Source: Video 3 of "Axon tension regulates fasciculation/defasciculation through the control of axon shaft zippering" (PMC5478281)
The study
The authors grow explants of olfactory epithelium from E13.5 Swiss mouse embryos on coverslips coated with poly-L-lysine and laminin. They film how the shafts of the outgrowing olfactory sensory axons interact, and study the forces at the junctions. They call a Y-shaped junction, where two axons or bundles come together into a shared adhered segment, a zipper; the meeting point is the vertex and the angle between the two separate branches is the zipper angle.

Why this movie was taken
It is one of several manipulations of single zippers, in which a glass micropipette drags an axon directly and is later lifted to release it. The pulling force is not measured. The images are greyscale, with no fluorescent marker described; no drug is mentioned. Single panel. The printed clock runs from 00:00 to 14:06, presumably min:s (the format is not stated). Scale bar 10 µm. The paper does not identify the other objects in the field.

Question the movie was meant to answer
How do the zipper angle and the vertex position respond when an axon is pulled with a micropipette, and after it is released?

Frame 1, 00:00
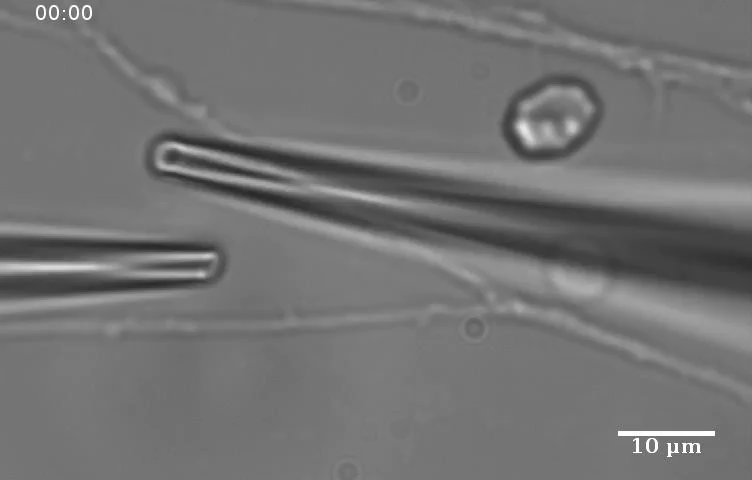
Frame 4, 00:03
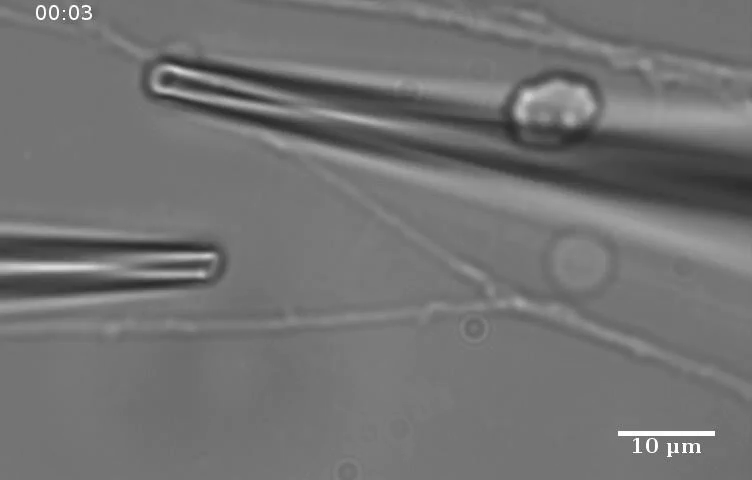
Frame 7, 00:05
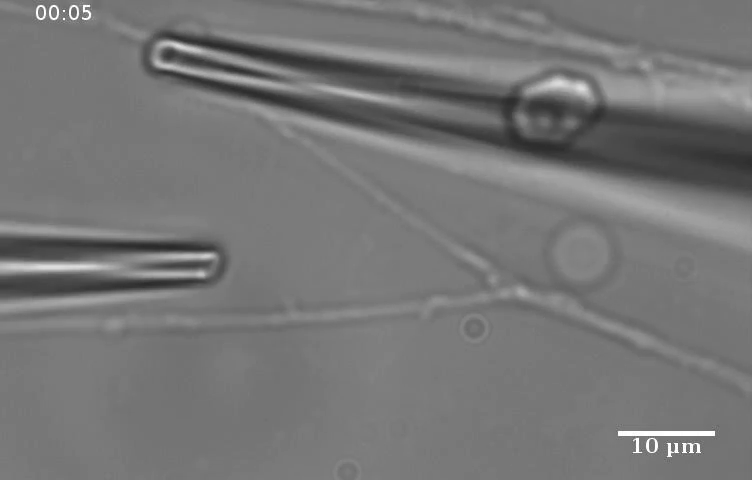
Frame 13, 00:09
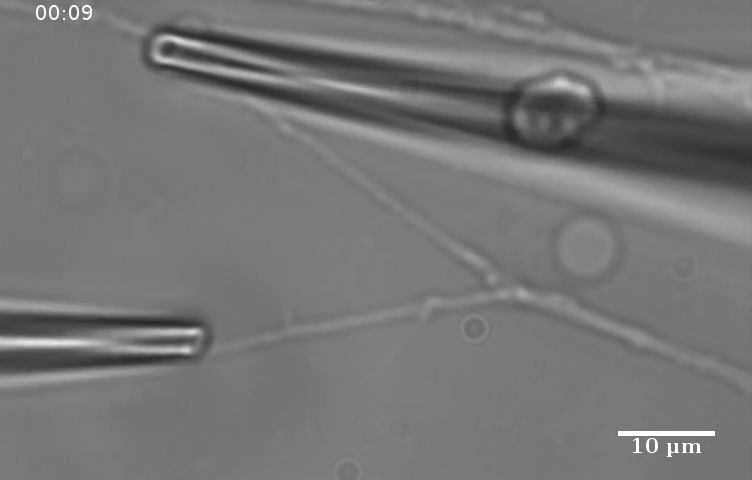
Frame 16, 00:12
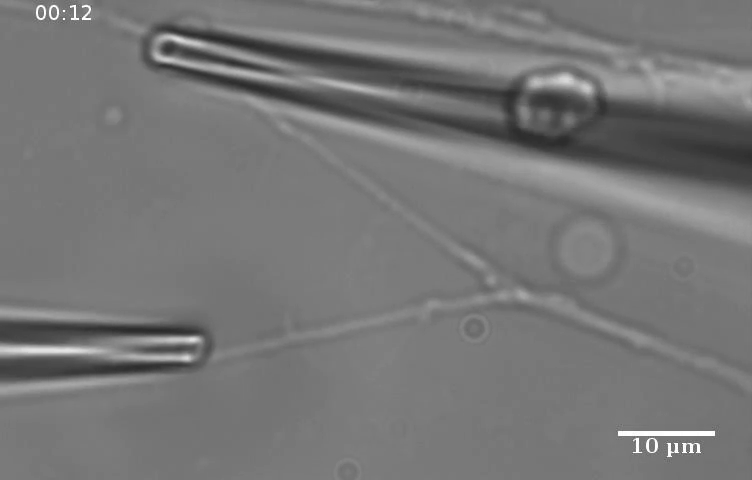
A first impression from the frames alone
After release a swelling sits near the former pipette contact, then leaves in two hops, restoring roughly the spacing between swellings seen before the pull. In the opening frames a small swelling lies far out on the lower branch, roughly 33 µm from the swelling near the vertex (rough reading from contact sheets). Just after release, the first distal swelling visible lies close to where the glass had been, only about 23-24 µm from the near one. It then moves away in two hops (10:12-10:25 and 11:04-11:10) while the near swelling barely moves. By 11:18 the spacing is again about 33 µm, and it then stays nearly constant. The notes treat this as transport. If it is the same swelling, another reading is that the glass pushed or trapped cargo or membrane toward the vertex, and the material returned once freed. It could also be a new transport jam at the compressed site. Elastic recoil of the shaft alone would not give hops with a fixed neighbour. The swelling's identity is unproven because the pipette hid this stretch for nine minutes.

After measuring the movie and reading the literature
Axon lumps slide independently; no proven return
After a glass needle lets go of an axon, one small lump slides away along it in two quick hops, but the second lump used as the ruler had also shifted by about 5 micrometres while the axon was held, so the apparent return to the original spacing is not shown and may be a coincidence.

The tests that would decide this could not be run: the bump's identity (the axon was hidden for nearly nine and a half minutes), its contents (nothing is labelled), and a touch-without-pull control. In the one comparable movie, Video 2, the effect did not repeat: the swelling near the released contact stayed in place (0 of 1).

What is seen is real movement of one bump. It appears beside the departing glass at frame 787, 24-25.5 µm from the swelling nearer the junction. It runs outward 3.6 µm in about 15 s and later 4.0 µm in about 6 s, while the nearer swelling hardly moves. Shaft texture between them keeps its place in both hops, and texture beyond in the one readable hop. The correlation control lost its match where the bump moved but did not return the right displacement, so it supports stillness rather than measuring motion. The kymographs show the same directly. The bump travels along the shaft; bulk sliding is unlikely.

The claimed restoration is not supported. The ruler moved: during the hold the nearer swelling shifted about 5 µm outward, although the shaft texture correlation for that interval is weak. Correcting for it puts the original far site at about 28 µm. The bump pauses at 29 µm, overshoots to 33 and ends at 29. Thus 33 µm is neither stable nor the right target. The value of 29 µm is close to the corrected site, however, so a looser return remains possible. The opening frames also offer other candidates, including a pair about 26 µm away.

Independent movement explains this without the glass. On this axon 3 of 3 tracked lateral features moved, and 2 of 3 did so before release and away from the contact: the nearer swelling outward, and a thin protrusion toward the junction. I claim this for this axon only, since Video 2 did not show it. The axon was already under pull, so spontaneity, motors and cargo are untested. In the second hop the bump changed side of the shaft and later drifted back, which may mean a surface bump, a thin axon or untwisting.

The paper uses Video 3 only for a junction that does not recede, and separately notes dynamic lateral protrusions (Fig 4G). No figure plots Video 3; Fig 9, opened, shows a related manipulation. The nearest opened work is on travelling actin waves and pressure-induced varicosities. What remains is a single descriptive case of low interest.

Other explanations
1) Glass displaced or trapped the original swelling, which returned when freed (finding's reading): 15%. For: bump under or within about 4-5 µm of the tip edge, moves outward after release, pauses and ends near the corrected original site. Against: first hop about 35 s after release, overshoot to 33 µm, uncompressed features on the same axon moved too, 0 of 1 repeat. Identity was hidden for nearly nine and a half minutes. 2) The bump is another original feature (the x=165/182 pair): 30-40% as an identity question, compatible with the best explanation. 3) New compression-induced varicosity or jam: 10%. Pressure makes varicosities in CNS axons in about 5 s; but similar swellings pre-existed. 4) Bulk sliding or recoil: about 5% for the hops. Texture is static between (2 of 2 hops) and beyond (1 readable hop); recoil is real in the first minute or so (about 2-2.5 µm of visible arc, read from the kymograph) but is smooth. 5) Tip or branch point of a thin axon in the bundle, or untwisting: about 10%; side switch and S-bend fit, resolution insufficient. Figures for 1, 3, 4, 5 compete with the best explanation and are approximate.

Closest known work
Nearest opened: PMC4805541 (passages): growth-cone-like actin waves move along hippocampal neurites at 2-3 µm/min. Same: bumps with protrusions moving along a neurite shaft. Different: nearly all anterograde, early neurons, slower than the hops (about 15-40 µm/min), nearer the near swelling's about 5 µm/min. PMC8785443 (passages) and PMC7886671 (passages): mechanical pressure makes varicosities in cultured CNS axons in seconds with slow partial recovery. Same: mechanical contact and swellings. Different: formation and recovery, not travel. Abstract only, not opened: PMC6168249 (actin blobs move both ways in dendrites about 1 µm/min and stall), PMC13131547 (model of mitochondrial jams), PMC8275823 (large vesicles move on neurite surfaces). What is left as new: only that bumps moved in hops on one held-then-released olfactory axon; no new mechanism.

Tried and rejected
Stage drift rejected (0.15 px or less). Bulk sliding tested by texture correlation: two-sided only in hop 2; hop 1 beyond gave -2.1 µm (r 0.77) and was discarded as contaminated; a quiet interval beyond the bump gave a false +1.35 µm (r 0.95), so distal windows are unreliable; the positive control lost the zero-shift match but not with the right displacement. Automatic trace failed on the distal part of frames 1-11; a guided trace was used. Video 2 trace switched branches at times; checked by eye. Identity could not be recovered: covered from about frame 13 to 787. Cannot be run here: labelled cargo or membrane, drug tests, touch-without-pull and untouched-axon controls.

